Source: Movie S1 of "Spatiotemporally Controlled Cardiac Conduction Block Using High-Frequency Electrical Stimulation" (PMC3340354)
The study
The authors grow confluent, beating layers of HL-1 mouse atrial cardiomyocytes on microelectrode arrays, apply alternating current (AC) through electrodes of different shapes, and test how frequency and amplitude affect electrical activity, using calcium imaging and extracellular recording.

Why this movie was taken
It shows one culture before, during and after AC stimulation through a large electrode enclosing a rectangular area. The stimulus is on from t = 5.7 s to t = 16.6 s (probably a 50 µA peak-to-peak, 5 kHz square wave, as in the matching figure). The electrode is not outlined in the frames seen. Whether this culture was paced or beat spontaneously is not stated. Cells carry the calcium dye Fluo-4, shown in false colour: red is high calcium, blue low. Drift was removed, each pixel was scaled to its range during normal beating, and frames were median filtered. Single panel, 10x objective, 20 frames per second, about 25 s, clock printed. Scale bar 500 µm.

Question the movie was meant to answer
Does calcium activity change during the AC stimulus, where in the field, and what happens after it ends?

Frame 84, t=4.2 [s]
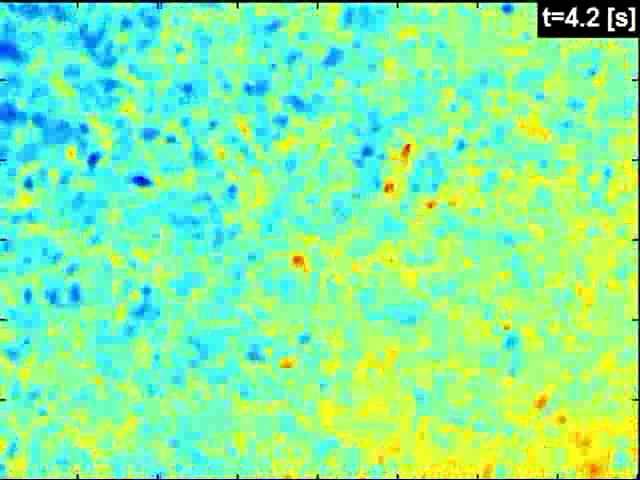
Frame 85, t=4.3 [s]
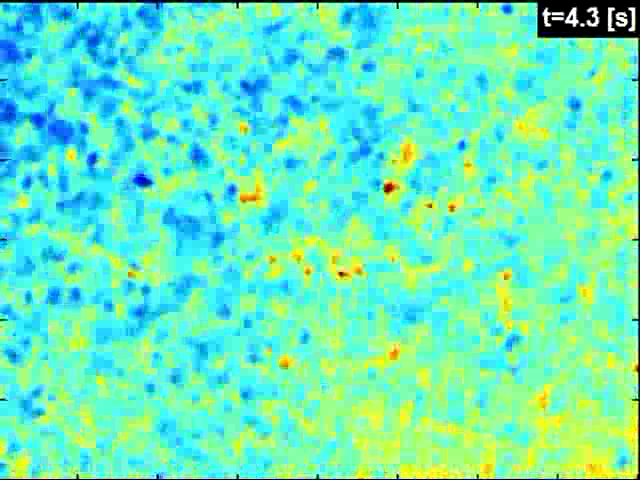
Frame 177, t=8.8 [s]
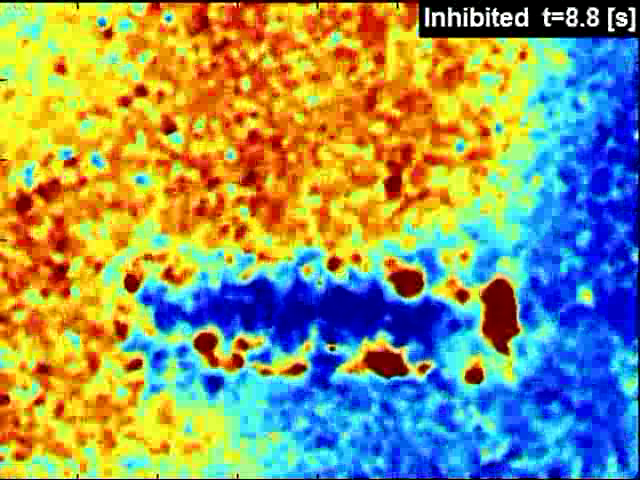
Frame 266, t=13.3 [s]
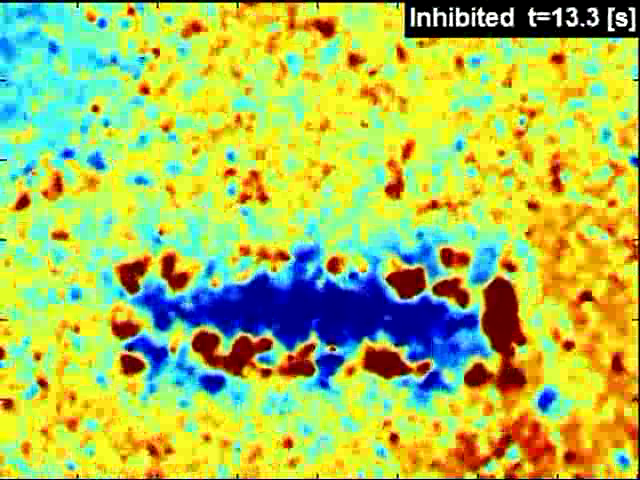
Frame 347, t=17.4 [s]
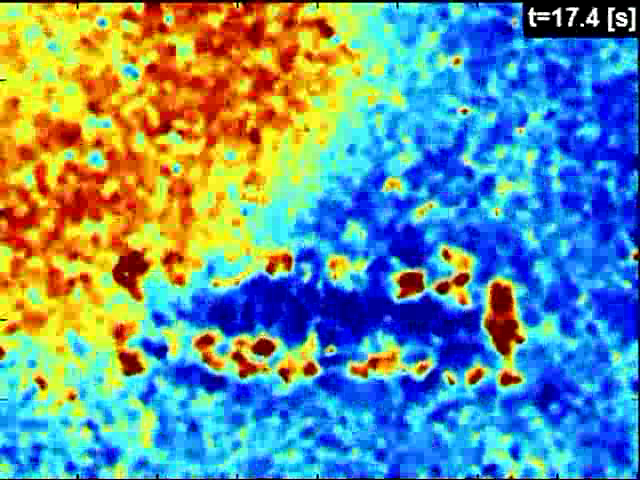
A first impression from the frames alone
Overloaded and calcium-depleted myocytes sit side by side for about 10 s without equalising. Seen: from about 6.5 s the border breaks into discrete, roughly cell- to cluster-sized foci at the top of the scale. They directly adjoin an interior at the bottom of the scale. Low finger-like patches also lie between foci and extend slightly outside the border (clear at frames 229-314). The boundaries stay sharp, although HL-1 cells are normally joined by gap junctions. Established: high cytosolic calcium can close connexin channels, while buffering and pumping also limit calcium spread. Inference: overloaded cells may have uncoupled from their neighbours. The border would then be a broken ring of uncoupled cells that helps shut waves out, a different cause of block from channel inactivation alone. Per-pixel scaling and clipping sharpen the contrast.

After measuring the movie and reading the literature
Patchy calcium border does not shut waves out
Patches of high and low calcium do sit side by side along a stimulated border, but in this one recording waves were stopped before nearly all patches were full and also where there were none, and they crossed again while most patches were still bright, so overload-driven uncoupling is unlikely to be what blocks them.

What could not be tested comes first. Nobody measured gap-junction coupling or voltage here, the calcium was scaled and clipped, and there is one movie with one onset and one offset. The cause of the block is therefore inferred.

The picture is real. During AC, 13 patches at the top of the scale line a rectangle of HL-1 cells, mostly under the electrode, beside an interior at the bottom of it; 12 low patches lie between the patches or at the outer edge. The larger bright patches are cell clusters (up to 160 µm). Sharpness says little, since the image was clipped and median filtered. 'Depleted' is not shown: the interior relaxes after its last beat, as the paper says.

The reader proposed that overloaded, uncoupled cells help shut waves out. Three counts speak against it. At the first wave after onset, 66 of 66 interior tiles are silent, against 0 of 432 control tiles outside, although only 1 of the 13 later foci is already above 0.9. At that wave 40 of 44 ring tiles free of foci are silent too, as are 8 of 12 later-low patches, at levels where a beat would have been visible. At the first wave after the block, 44 of 44 of those ring tiles and 62 of 66 interior tiles beat, while 10 of 13 foci are still almost fully clipped.

Some measurements go the other way. Four low patches, all at or beyond the outer edge, kept beating, and 7 of 13 foci kept part of their swing at first. Foci had begun to fall (0.75-0.97) before the returning wave. That wave reached the interior up to half a frame late, and it may have used the gaps: only 3 of 13 foci clearly beat with it, although clipping hides the rest and all 13 recover within later beats. So uncoupled islands with no role in block remain possible. The printed 'Inhibited' label probably outlasts the stimulus, which makes the offset time inferred.

The best account is the paper's: AC makes cells near the electrode inexcitable, some load calcium, and the enclosed region rests. Patchiness may come from heterogeneous cells or partly from scaling, for which the evidence is weak.

The pattern is printed in Figs 1D and 2. Calcium-driven connexin closure is known over minutes of stress in other cells. What is left as new is small: in this culture, raised border calcium outlasts the block.

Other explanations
1. Uncoupling by calcium overload helps shut waves out: about 5%. For: sharp edges; calcium contributes to closing cardiac connexin channels; slight delay on re-entry. Against: a, b and c above. Timing also differs: the documented closure is over minutes of oxygen-glucose deprivation. Direct test (dye transfer) cannot be run.
2. Some foci are partly uncoupled islands with no role in block: about 12%, not excluded. For: 10 of 13 foci do not show >40% of normal swing until later beats (335-396), and the wave could go through gaps. Against: ceiling clipping would hide the same beats; 13 of 13 do recover beats; buffering and pumping keep calcium local without uncoupling (established knowledge).
3. Focus shapes set partly by per-pixel scaling: about 50% as a contributor, not as the whole cause. For: weaker normalised pre-AC beats in foci, 0.125 against 0.163; pixelwise rho -0.31. Against: along the long sides rho -0.26 lies inside the shift null (-0.28 to 0.23).
4. Electrode glare, contraction or focus shift: about 5%. Against: rise over seconds, and decay over beats after the end.
5. Real patchiness from heterogeneous HL-1 cells: likely contributor; HL-1 is described as functionally heterogeneous. Not testable here.

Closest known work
Nearest: PMC3340354 (opened), the source paper: same high border, low interior and quick reversal. Left over: counts showing block without foci and conduction with most foci still bright; a small refinement.
PMC3607587 (opened in passages): calcium and pH partly close cardiac connexin channels in oxygen-glucose deprivation (Cx43 conductance down 53% in 5 min); supports the premise, but transfected cells, no AC.
PMC10598858 (opened in passages): calcium-dependent uncoupling of astrocytes after 2 min of metabolic stress; different tissue.
PMC3938655 (opened in passages): HL-1 clones; carbenoxolone slows or blocks conduction; parent line heterogeneous; no AC.
PMC7194403 (not opened; abstract opening only): high-frequency shocks and virtual electrodes in rat hearts.
Tandri et al.: known only through the source paper's discussion; my search did not return it.

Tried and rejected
Do foci complete the fence? No: 66 of 66 interior and 40 of 44 focus-free ring tiles are silent at beat 127, when 1 of 13 foci is above 0.9. Does overload stop re-entry? No: 44 of 44 ring and 62 of 66 interior tiles beat at 323, up to about 0.5 frame late. Are foci only weak-signal pixels inflated by scaling? Weak trend, inside the shift null. Is edge sharpness evidence of uncoupling? Uninformative: clipped and median filtered. My first draft said all low fingers were silent and foci were fully clipped before the first returning wave; the counts narrowed both (8 of 12; foci at 0.75-0.97 just before). Duplicated frames: none. Six literature searches found no report of uncoupling as the cause of AC block; a seventh, for Tandri, did not return that paper.

